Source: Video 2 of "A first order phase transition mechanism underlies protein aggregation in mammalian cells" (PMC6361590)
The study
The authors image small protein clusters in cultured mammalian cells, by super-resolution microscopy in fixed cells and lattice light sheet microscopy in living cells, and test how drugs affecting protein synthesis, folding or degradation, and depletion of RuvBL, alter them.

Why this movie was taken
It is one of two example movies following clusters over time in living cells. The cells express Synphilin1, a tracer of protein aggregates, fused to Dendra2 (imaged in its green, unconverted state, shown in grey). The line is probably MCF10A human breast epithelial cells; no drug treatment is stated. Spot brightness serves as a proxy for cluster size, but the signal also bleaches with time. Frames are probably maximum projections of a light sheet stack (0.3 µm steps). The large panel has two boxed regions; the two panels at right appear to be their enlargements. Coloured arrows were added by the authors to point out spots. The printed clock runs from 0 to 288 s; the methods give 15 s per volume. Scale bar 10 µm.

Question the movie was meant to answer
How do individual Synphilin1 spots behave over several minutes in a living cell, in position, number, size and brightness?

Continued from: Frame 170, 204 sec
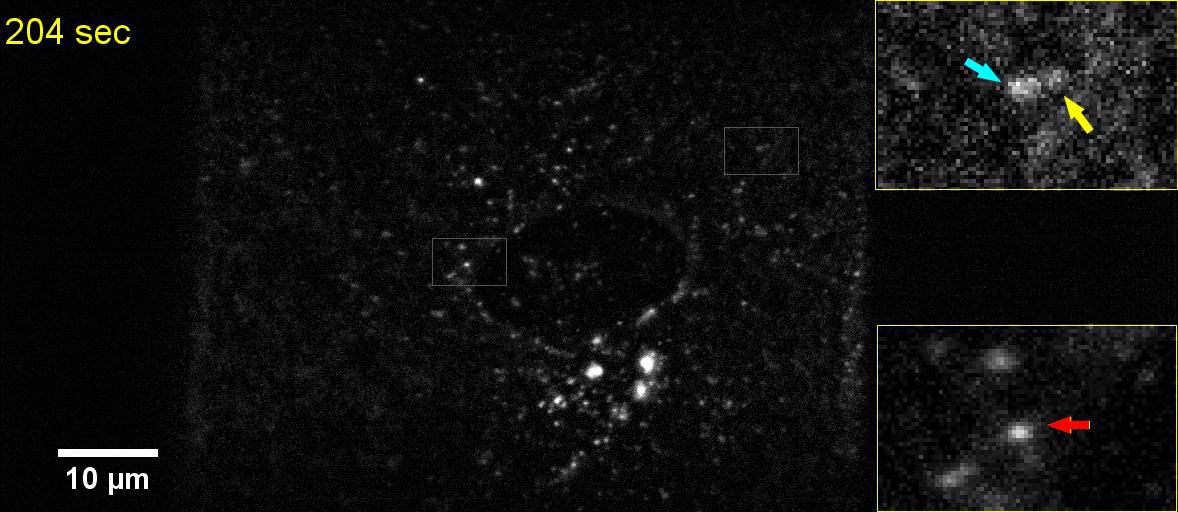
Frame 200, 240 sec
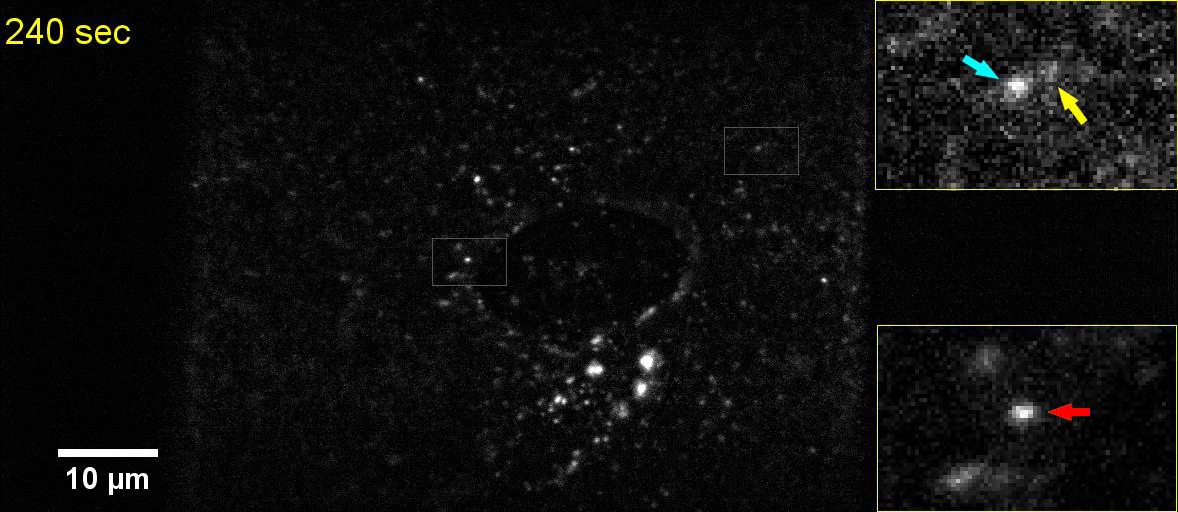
The nuclear-edge cluster stays one compact body through 240 s, so the change at 204 s has lasted, but its tracer still does not show that two clusters became one. No shoulder or tail returns, and it shifts about 0.5 µm, mostly in the last 12 s. Its signal stays within about a tenth of its 204 s level, well below that of the joined pair, so a brief loss of focus at 204 s does not explain the deficit. The elongated cluster about 2 µm away also persists with a similar signal, which leaves departure of the dim partner at least as likely as fusion.

In the periphery, the bright cluster regains its compact form, which argues against loosening at 204 s. Its faint partner comes to about 0.55 µm at 216 s, turns diffuse, and lies about 0.95 µm away at 240 s: another approach without lasting union.

A very mobile cluster has probably entered view. A compact bright spot appears in the peripheral cytoplasm at 228 s, is gone at 240 s, and an equally bright one then lies about 7 µm away. If they are one cluster it averaged about 0.6 µm/s, near the 1 µm/s reported for the few polyglutamine clusters carried by active transport in other cells (PMC6322900). The largest clusters remain fixed, and the one that brightened by 192 s loses most of its extra signal while staying compact.

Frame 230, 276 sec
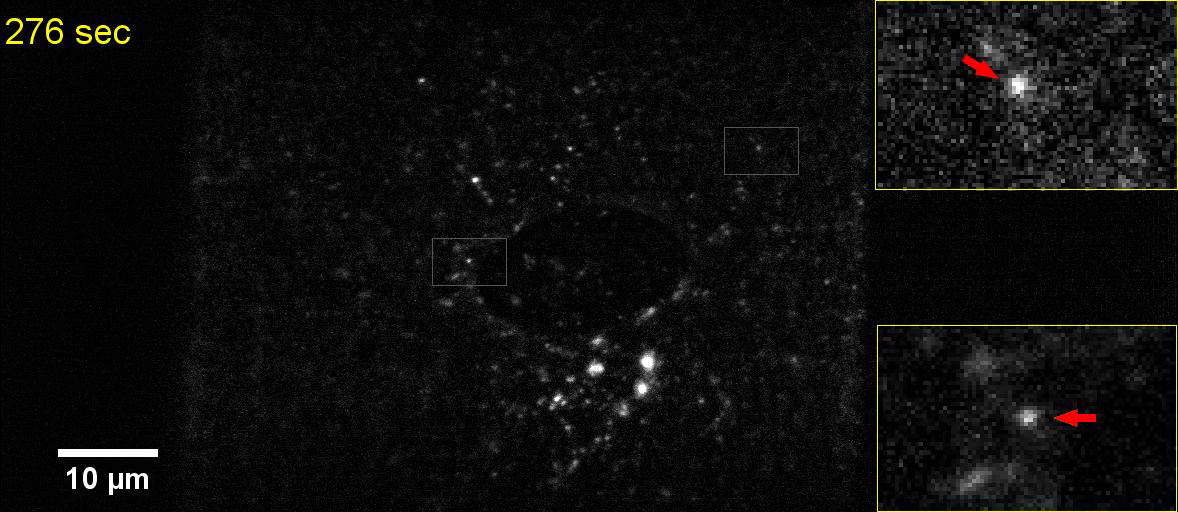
The peripheral pair may have coalesced after several failed approaches, as expected if only some encounters lead to sticking, but the tracer gives this only brief support. The faint cluster, about 0.95 µm away at 240 s, is gone from its place by 252 s, and the authors now mark only the bright cluster, which looks broader and gives about a quarter more signal. The partner had carried about half as much as the bright cluster, so a complete merger should have added more, and by 276 s the gain is gone and the cluster is narrower again. A weak extension appears toward the partner's former side at 264 s, and a faint cluster lies about 1.2 µm away on another side at 276 s. The partner may instead have moved out of view, dissolved or sunk into background.

At the nuclear edge, the single cluster stays single while losing about a third of its signal, faster than its surroundings and than the elongated cluster nearby, which holds nearly steady. Loss of tracer or a change of depth probably contributes. This gives no sign of a second cluster's material inside it.

The bright mobile cluster seen at 240 s has a likely match about 2.5 µm away at 252 and 264 s, and another back near its earlier place at 276 s, dimmer. Stops and reversals fit transport along a track, though identity between steps is not certain.

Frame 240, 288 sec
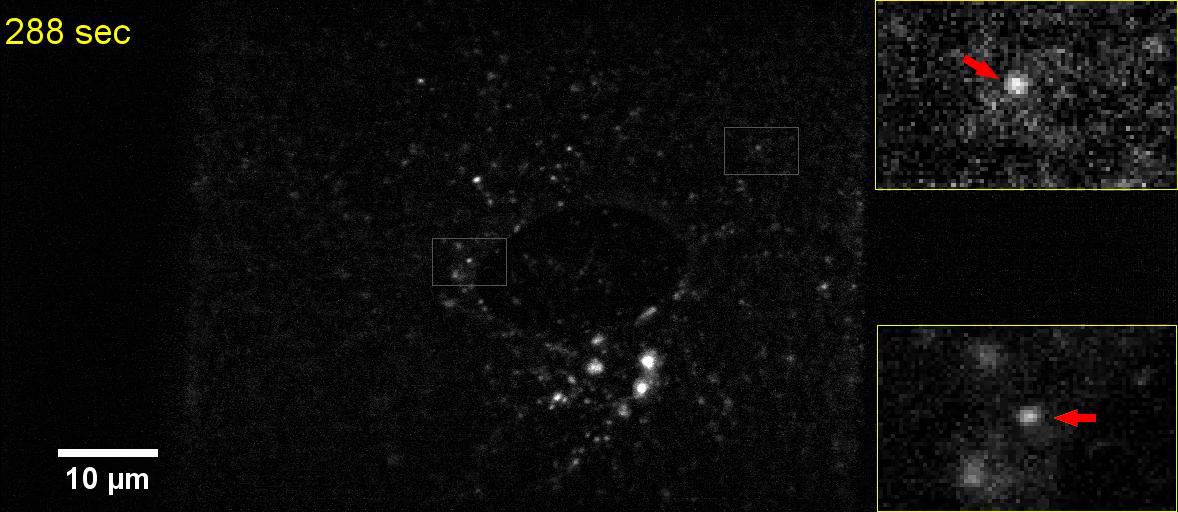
Both marked clusters end the movie as single bodies, which fits coalescence without proving it. At the nuclear edge, the cluster stays single and almost still, with no partner re-emerging in the 84 s since 204 s; the earlier pair never looked this simple for so long. Yet it now holds only about 40% of the joined pair's signal, while the neighbour about 2 µm away, now rounder and more diffuse, still holds at least as much as the dim partner did. That neighbour could still be the departed partner, and its stretched shape was probably orientation or motion rather than a fixed form.

In the periphery, the cluster is round again and moves less than 0.1 µm. The faint spot beside it at 276 s is no longer distinct, so it gives little support for an escaped partner. Fusion, dissolution and fading into background all remain possible.

The largest clusters beside the nucleus again hold their places. Over nearly five minutes they have slid only about 0.5–0.8 µm, together with the nucleus, so this is mostly drift of the cell or stage, and they stayed anchored or too bulky to diffuse. Small clusters moved, met and often parted. Growth by coalescence, if it occurs here, therefore probably depends on rare productive encounters, and brightness does not confirm either marked case.

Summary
From other work, misfolded proteins collect into clusters that grow by adding molecules or coalescing, and shrink when chaperones disassemble them or degradation clears them. Synphilin1-Dendra2 tags such clusters here. Already at 0 s the cell holds many small ones, and the largest sit together on one side of the nucleus, probably near the centrosome. The largest slide only about 0.5–0.8 µm in 288 s, along with the nucleus, as expected if they are anchored or too bulky to diffuse.

Small clusters shift between pausing and moving, sometimes more than 1 µm in 12 s. Most encounters followed here did not last: the peripheral pair closed to about 0.5 µm by 120 s, separated to about 1 µm by 156 s, and approached again. The nuclear-edge pair joined at 180 s and was marked as a single cluster from 204 s to 288 s; the peripheral pair was marked as one from 252 s. Both outcomes fit coalescence in shape, but in neither does the tracer of the two partners clearly add up, and departure or disappearance of the dimmer partner fits at least as well. In polyglutamine-expressing cells, small clusters moved mostly by diffusion and underwent both fusion and fragmentation, with under 3% actively transported (PMC6322900).

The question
The movie answers this partly. Position is clearest: large clusters stay put while small ones move irregularly, with pauses (0–48 s). For number, both marked pairs end as single clusters, at 204 s at the nuclear edge and 252 s in the periphery. At the nuclear edge the single cluster carries only about 60% of the joined pair's signal, about what its bright member had alone, while a cluster newly seen about 2 µm away carries roughly the rest; fusion is therefore unproven. In the periphery the surviving cluster gains about a quarter in signal at 252 s, less than its partner held, and loses it by 276 s.

Size and brightness are poorly answered. The largest clusters are clipped in the display. Background noise outside the cell more than doubles over the movie, so the display was probably rescaled against bleaching, and the loss of many small clusters from view by 288 s cannot be read as clearance. Comparison within the same frames still works: the bright peripheral cluster rises to about 1.6 times its 12–24 s signal by 72–96 s while other small clusters typically lose about a fifth, so it probably gained tracer before any merger with its marked neighbour.

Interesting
1. An elongated cluster about 2 µm long lies along the nuclear edge throughout, from 0 to 288 s. It could be a stiff aggregate or one shaped by a membrane; touching clusters would look similar. I am confident of the shape, not the cause. Photobleaching part of it would test internal mixing, and a nuclear-envelope marker would test contact.

2. A cluster about 5 µm from the nucleus, on the side away from the largest ones, is broad until 180 s, then compact and about 40% brighter within one 12 s step. The extra signal is mostly gone by 240 s, but it stays compact to 288 s. A small neighbour touched it at 168 s. Compaction or coalescence is possible; so is a change of depth. Confidence is moderate. Summing intensity through the whole volume would separate added tracer from compaction.

3. A compact bright spot in the peripheral cytoplasm at 228 s is replaced at 240 s by one about 7 µm away, which then seems to move 2.5 µm and back by 276 s. One cluster running at about 0.6 µm/s would suggest a motor, but two clusters appearing and vanishing is possible, so confidence is low to moderate. Faster imaging with microtubules labelled, then nocodazole, would test it.

4. Small clusters form a row several micrometres long beyond the largest ones, clearest at 96–120 s and partly visible from 0 to 288 s. They may lie along a microtubule, though chance alignment is possible; confidence is low. The same microtubule test would apply.

